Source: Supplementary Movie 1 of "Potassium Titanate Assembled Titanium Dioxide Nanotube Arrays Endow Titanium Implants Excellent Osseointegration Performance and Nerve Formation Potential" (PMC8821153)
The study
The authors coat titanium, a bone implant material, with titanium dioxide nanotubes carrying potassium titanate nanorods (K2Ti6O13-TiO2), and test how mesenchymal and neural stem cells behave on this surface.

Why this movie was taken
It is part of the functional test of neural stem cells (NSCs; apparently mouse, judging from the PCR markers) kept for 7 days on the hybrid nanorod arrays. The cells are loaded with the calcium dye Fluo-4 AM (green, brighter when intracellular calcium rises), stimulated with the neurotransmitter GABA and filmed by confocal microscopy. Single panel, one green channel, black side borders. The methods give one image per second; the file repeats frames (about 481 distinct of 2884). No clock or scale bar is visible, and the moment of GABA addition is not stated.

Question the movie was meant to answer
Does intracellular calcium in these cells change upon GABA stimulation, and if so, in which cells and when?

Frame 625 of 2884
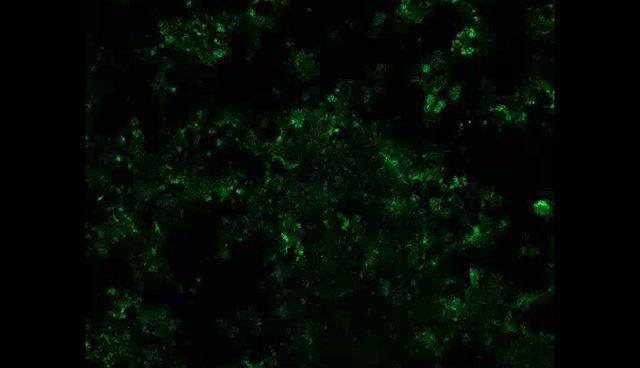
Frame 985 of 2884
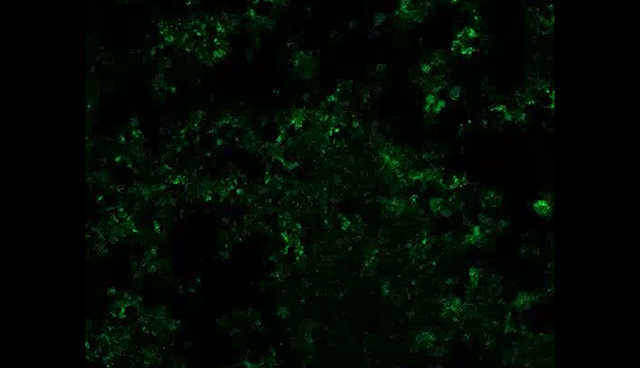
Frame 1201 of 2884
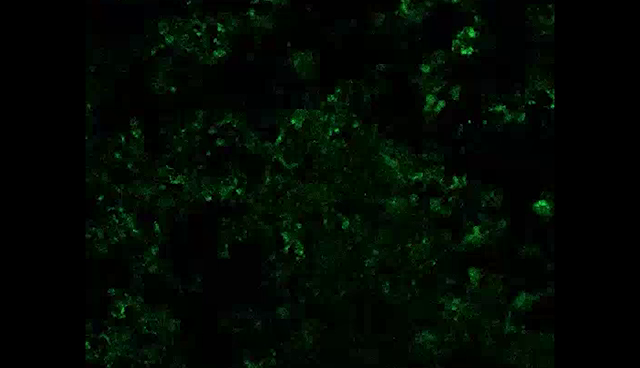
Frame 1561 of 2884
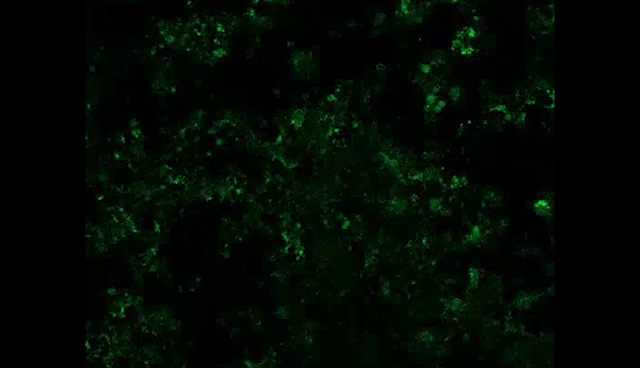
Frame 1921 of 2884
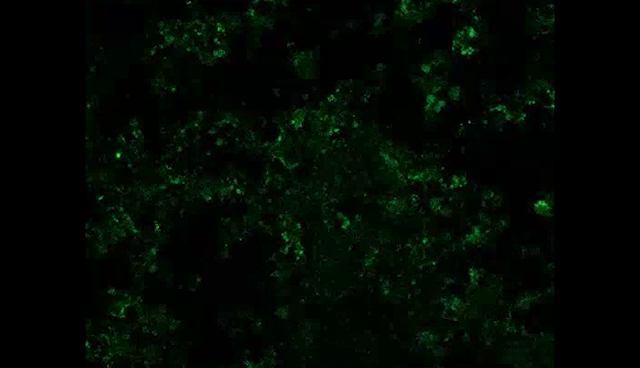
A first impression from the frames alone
One process-bearing cell makes a private, slow calcium transient with a plateau while its neighbours stay flat. According to the frame-by-frame notes, the Fluo-4 signal is steady for 40 s or more. It then gains about 40% in some 12 s, creeps to about 50% above rest near 200 s and returns by about 242 s (if each distinct image is one second), with a half-height width of about 70 s. The cell body keeps its place and the process seems to brighten too, so focus drift is unlikely. A fast climb followed by a long plateau is known from store release with store-operated entry, often in glia-like or progenitor cells, and from sustained depolarizing entry. Only one cell among many answering would suggest a rare cell state (high internal chloride, receptor expression or lineage), a spontaneous event or injury. The background gives no GABA time, so the cause stays open. The contact sheets alone are too small to measure this event.

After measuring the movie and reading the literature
One cell brightens slowly, in both supplementary movies
One cell of 137 bright objects measured brightens for about 60 images and then fades while the others stay flat, but the movie labelled as the control contains the same recording, so the event cannot be tied to the implant surface or to GABA.

The most secure result concerns the control. Supplementary Movie 2, captioned as cells on culture plastic, shows the same recording as Movie 1. After a 2.7% change of scale the mean images correlate at 0.9996 (mirrored, 0.08). With the static picture and trend removed, 577 of 577 sampled frames match best at the same frame number. Of 137 bright objects, 137 match their own partner best by detrended trace: lowest r 0.93, median 0.97, mismatched pairs 0.02. How the files came to match, a mistaken upload for instance, cannot be told from here; raw files would settle it. So the event can neither repeat in, nor be absent from, a control.

The brightening itself is there, in 1 of 137 objects. It is the strongest positive object in the event map, 36% in a fixed soma box but only 19% in a blind, larger box. The next object reaches 10%, and an injected 35% rise is recovered everywhere. The plateau survives the picture refresh at frame 1201.

Several measurements go against the first reader's account. About 12 of 14 units of the rise fall in two sampled steps, as compression updates would give, so its speed is unsafe. Half the soma does not brighten, the outline grows by a fifth, and the process hardly changes. The cell's own image needs a gain and a small shift together, and even then 0.46 of the change is unexplained. Nor does it settle at rest: it later dims to 0.63 in the mask, 0.72 in the blind box, the lowest of 137.

I read it as probably a lone slow calcium rise (about 55%), with shape or focus change next (35%). Cause is untested: the file gives no GABA time, blocker, death marker or cell identity. Fixed cultures in Figure 6 contain both neuronal and glial cells. Spontaneous transients lasting minutes are known in striatal neurons and astrocytes (PMC3893197; PMC6927941), so only one unexplained instance is left as new.

The paper does not report this cell. Figure 7C plots another object; its inset layout matches, by eye, the small wandering left spot, which is also in Movie 2. The trace comparison is weak (best 0.57; the focal cell reaches 0.46 at another time scale). The text says the control showed no calcium sparks, citing Movie 2. The files as deposited cannot support that comparison; whether other, undeposited recordings do is unknown.

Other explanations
1) Shape or focal-plane change (about 35%). For: outline area up 20%, centre shift, half the soma unchanged; best fit needs gain and shift together; later dimming. Against: shift alone explains little (0.86 left); neighbours stable. Defocus and thickening, which can mimic gain, were not modelled. 
2) Damage with calcium overload, then dye loss (about 25%, overlaps the calcium reading). For: lowest late level of 137 objects. Against: it pauses at the earlier level first; stepwise fall may be codec; no death marker. 
3) GABA response of a rare cell state (about 5%). For: GABA was given at an unstated time. Against: 1 of 137 answers; no real control; no antagonist. 
4) Compression alone (about 5-10%). For: most of the rise falls in two steps. Against: plateau survives the refresh at frame 1201 and the change is cell-shaped. 
5) Whole-field drift or bleaching: rejected as sole cause.

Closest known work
Nearest opened: PMC3893197 (passages): spontaneous slow Ca2+ transients up to about 200 s in striatal putative neurons and astrocytes; about 5% of events in putative neurons exceed a minute; mainly ER release. Same: slow, long single-cell rise without stimulus. Differs: slices, repeated events, pharmacology, hundreds of cells. Left as new: only one unexplained instance in an NSC-derived culture. 
PMC6927941 (passages): such events last up to about 300 s and store-operated entry blockers make them rarer; mechanism untested here. 
PMC9364045 (passages): astrocyte transients of 9 s, or 13 s after neighbour death; much shorter. 
PMC11195948 (passages): GABA-A and calcium in SVZ precursor differentiation; no comparable acute trace in passages read. 
Abstract only: PMC3904109, GABA-A calcium increases in SVZ cells; PMC2866321, store-operated entry in neural progenitors. 
PMC8821153: source. One search found no correction; it covers only open PMC papers.

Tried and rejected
Several co-responding cells: 1 of 137 only, in the event window and at any time; sensitivity shown by injection. Pure displacement: leaves 0.86 of the change. Codec-only: plateau survives the refresh. Whole-field drift or bleaching. Movie 2 as independent control: same recording. One file made directly from the other: block-grid spectrum hints at a common parent, not decisive. Soma-to-process order: process signal too weak. Identifying the focal cell with Fig. 7C: position rejects it, trace test is weak.

